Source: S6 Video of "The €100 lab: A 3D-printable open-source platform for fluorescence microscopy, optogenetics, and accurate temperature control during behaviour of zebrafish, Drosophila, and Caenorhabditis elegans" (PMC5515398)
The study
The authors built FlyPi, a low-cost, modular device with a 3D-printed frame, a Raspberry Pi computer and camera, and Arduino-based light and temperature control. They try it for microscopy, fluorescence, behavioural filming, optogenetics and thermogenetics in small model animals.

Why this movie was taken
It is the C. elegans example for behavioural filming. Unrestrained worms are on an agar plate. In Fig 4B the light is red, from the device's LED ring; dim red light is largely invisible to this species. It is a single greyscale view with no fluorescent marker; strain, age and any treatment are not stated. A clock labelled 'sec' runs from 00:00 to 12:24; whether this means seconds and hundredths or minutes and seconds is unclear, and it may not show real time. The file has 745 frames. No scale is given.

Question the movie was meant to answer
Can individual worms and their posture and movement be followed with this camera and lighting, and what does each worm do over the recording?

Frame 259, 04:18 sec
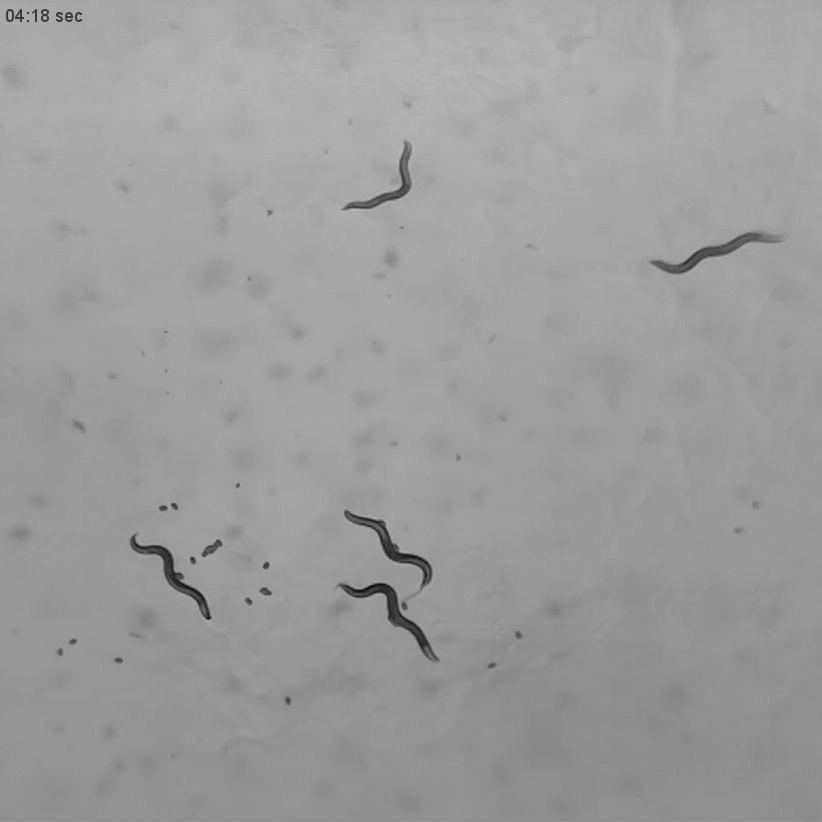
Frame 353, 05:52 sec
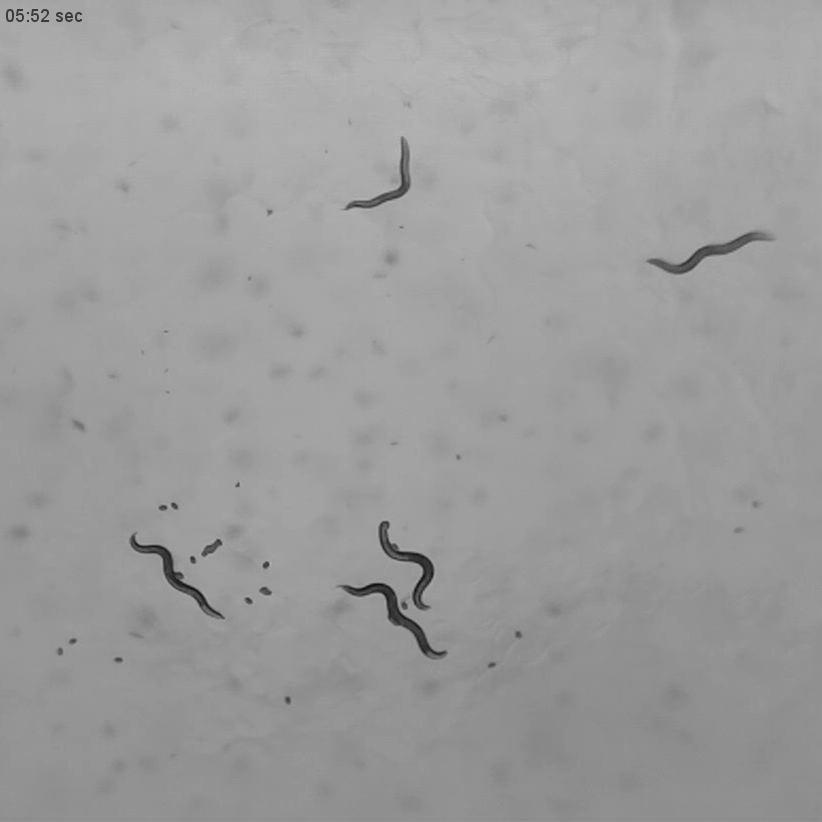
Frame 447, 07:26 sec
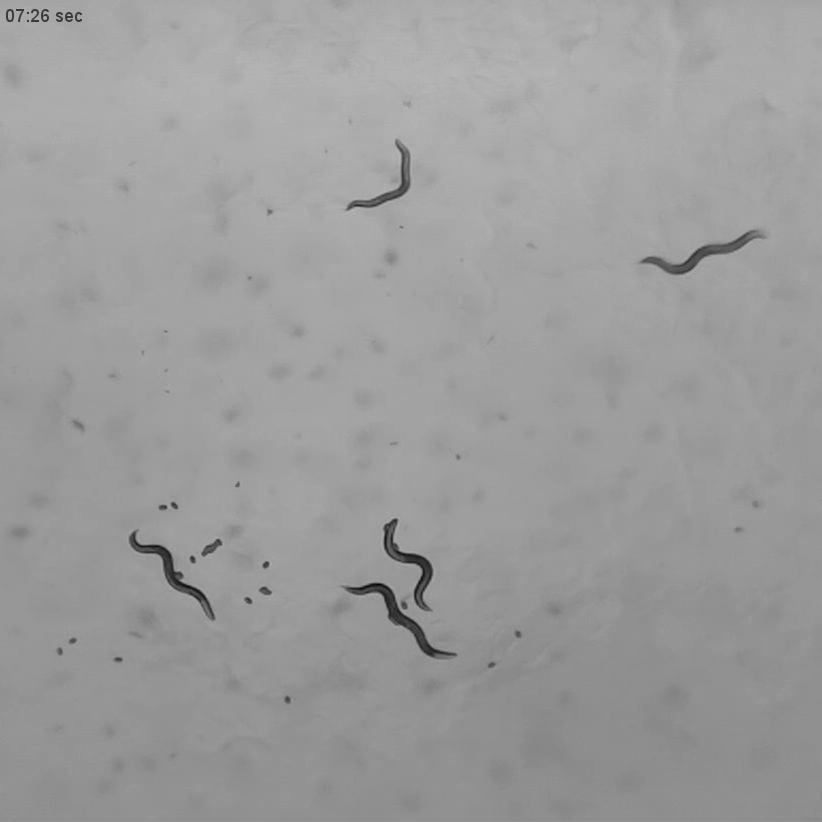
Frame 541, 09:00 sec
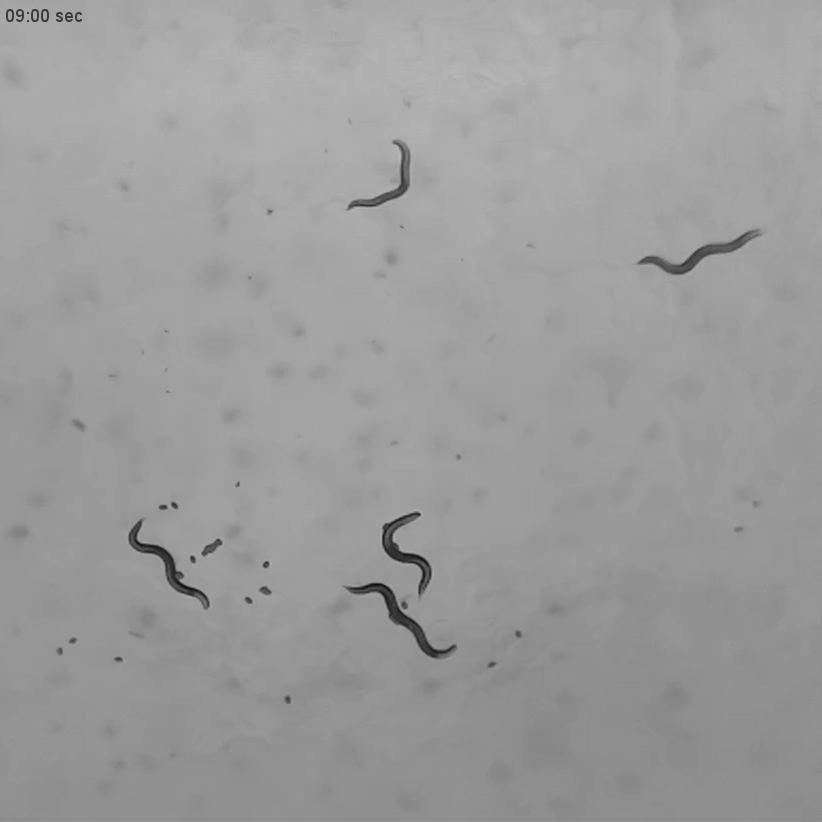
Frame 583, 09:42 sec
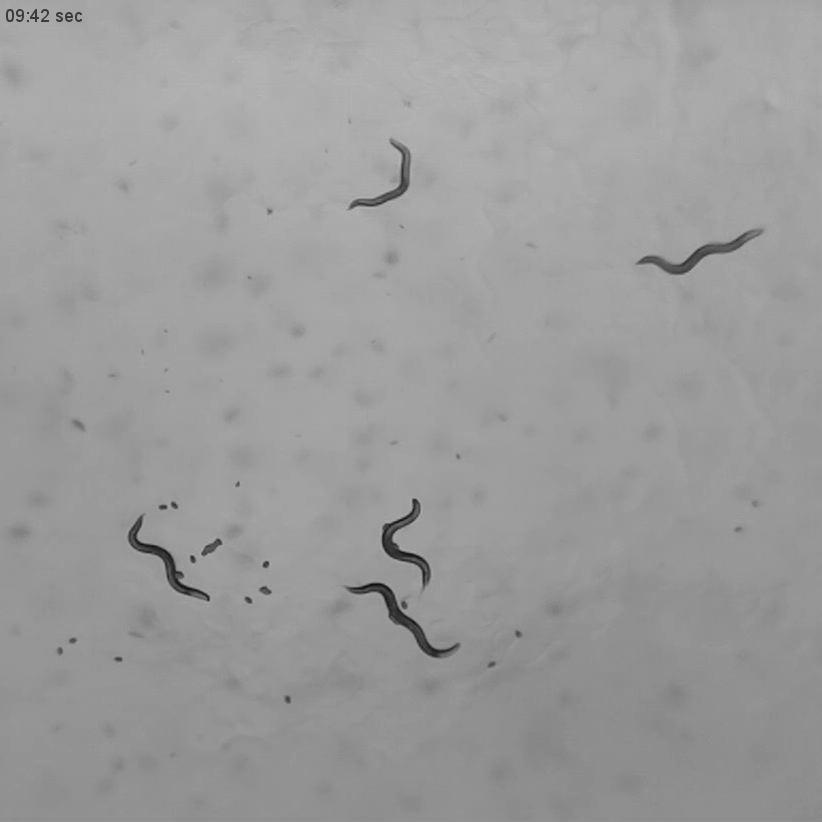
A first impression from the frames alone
A near-contact between two worms coincides with a direction change in one and the forward episode of the other. Seen: as the middle worm reverses, its tail tip comes to within about one body width of the lowest worm's mid-body and the oval beside it (from about frames 298-353), and stays there until the reversal ends near frame 411. The lowest worm creeps forward over roughly the same period. It parks again by about frame 541, after the middle worm's tail has been drawn away. Known: gentle posterior touch, sensed by PLM touch neurons, promotes forward movement in C. elegans. Inference: touch, or coupling through the shared water film, may have ended one reversal and nudged the neighbour forward. The notes treat the animals as independent and did not consider this. True contact is not resolved, and with only one encounter the timing could be coincidence.

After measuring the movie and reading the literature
Two worms pass closely without touching
One worm backs up until its rear is about one body width from a neighbour and then leaves; they never visibly touch, and the neighbour had already begun a slow forward creep, so this single encounter gives no good reason to think one affected the other.

The deciding tests, many encounters against shifted times and touch-insensitive worms, cannot be run on this movie. It holds one encounter.

The first reader saw a middle worm reverse until its tail came close to the lowest worm and an egg-like oval, and suggested that touch or shared water ended the reversal and nudged the neighbour forward.

The approach is real. The gap shrinks from about 25 px to 12.5 px at frame 365 and reopens after about 505. Bodies are 10-14 px wide, so about one body width remains. The middle worm comes within about 6 px of the oval. No contact is visible. A pale trail joined its tail to the oval from the start; the reversing tail follows it, then veers off, as if backing along an old track (inference).

The lowest worm does creep forward, 12-17 px by gut texture. It stopped backing near frame 185, and its front and middle had advanced half a pixel by 215-227, with the tail tip still about 37 px away. That early creep is slow, and the rear third starts only at 259. The faster phase (about 300-490) fits the close-gap window (285-505); r = 0.74, reached by 2.4% of circular shifts. This is the best evidence for coupling, but each trace is one slow hump and the lag is not resolved.

The count does not favour coupling: 1 of the pair's 4 direction switches lies in the close window, which covers 30% of the movie. The middle worm's earlier reversal ended as gradually, near 131, with the gap unchanged. The lowest worm had a backward burst without approach, and the distant right worm moved at 320-390. The oval between the pair stayed put to 0.25 px, and the lowest worm's sideways shift did not spring back, so an elastic pull is unlikely; a weak film is not excluded. The nearest point was behind the lowest worm's mid-body bump at first, which would allow a forward touch response, but in front of it from about 335, where touch should cause reversal (established knowledge).

A missed confound: the image shakes sideways at 395-439, as the middle worm turns. Slowing began at about 355, so the shake is not needed.

The source paper measures nothing in this movie. Spontaneous forward-reverse cycling is standard (abstract only), and density did not raise N2 reversal rate in aggregation work (strain here unknown).

Seen: a near-approach and an overlap in time. Untested: any cause. The touch reading is not supported.

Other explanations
1. Gentle touch to the lowest worm (PLM type), 4%. For: speed-up from 0.02 to 0.08 px/frame during proximity; when the speed-up starts (about 300) the nearest point is 42-43% of body length from the tail tip, behind the mid-body bump, where touch would favour forward motion. Against: no resolved contact; direction had already changed. From about frame 335 the nearest point is at 56-65%, in front of the bump (probable vulva, 50-57%), where established knowledge predicts reversal. Test that would decide: mec-4; not available.
2. Water-film or mechanical coupling, 6%. For: gap about one body width; a film cannot be seen here. Against: the oval between them stays put to 0.25 px; the lowest worm's sideways shift (up to about 2 px) grows from about frame 215 and does not spring back when the tail leaves. This argues against an elastic pull, not against a weak film.
3. Touching the oval or neighbour ended the middle worm's reversal, 5%. For: it stops near closest approach, and its tail leaves the old trail just short of the oval. Against: about 6 px gap, about 40-frame slow-down, same profile in the earlier reversal (1 of 2 measured reversals ended near the neighbour).
4. Vibration, 3%. A sideways image shake at frames 395-439 (steps 0.5-1.8 px; median 0.05) coincides with the stop and turn. Against: slowing began at about 355 and the lowest worm's speed-up at about 300.

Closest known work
Nearest opened: PMC6522220 (passages read). Same: asks how neighbours alter reversal and speed; reversal rate rises with neighbour density in npr-1 but not in N2; mentions liquid-film adhesion. Differs: groups, not a pair. PMC8827482 (passages read). Same: posterior touch-neuron activation gives sprints, anterior gives reversals. Differs: optogenetic, thousands of trials, no neighbour. PMC3618225 (passages read). Same: tail contact with another worm alters direction. Differs: male, needs contact, triggers backing; here the reversal began before approach. Not opened, abstract only: PMC8570696, spontaneous cycling between forward runs and reversals, the ordinary account of this movie; PMC5438190, hair touch assay. What is left as new: nothing established; only an untested overlap in one encounter.

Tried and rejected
The first slide trace and a first drift correction with the wrong sign (found from static eggs) were replaced for the lowest worm by plate-fixed texture kymographs. The middle worm's timing still uses the centreline slide with the first correction; that error is at most a few thousandths of a px per frame against speeds of 0.3-0.8, and its texture trace has slips near frames 230 and 500 (peak there 385). Egg shift of 1.5-2 px in template tracking vanished with drift-corrected centroids. Left-worm texture numbers underestimate its kymograph motion and are not used. Frame 583-585 is a 2.4 grey-level brightness step without shift. One script failed on syntax and was rerun. Clock: frame 64 reads 01:04, so the first field rolls over at 60; it is not hundredths. Minutes:seconds or seconds:sixtieths both fit; real time is not established.

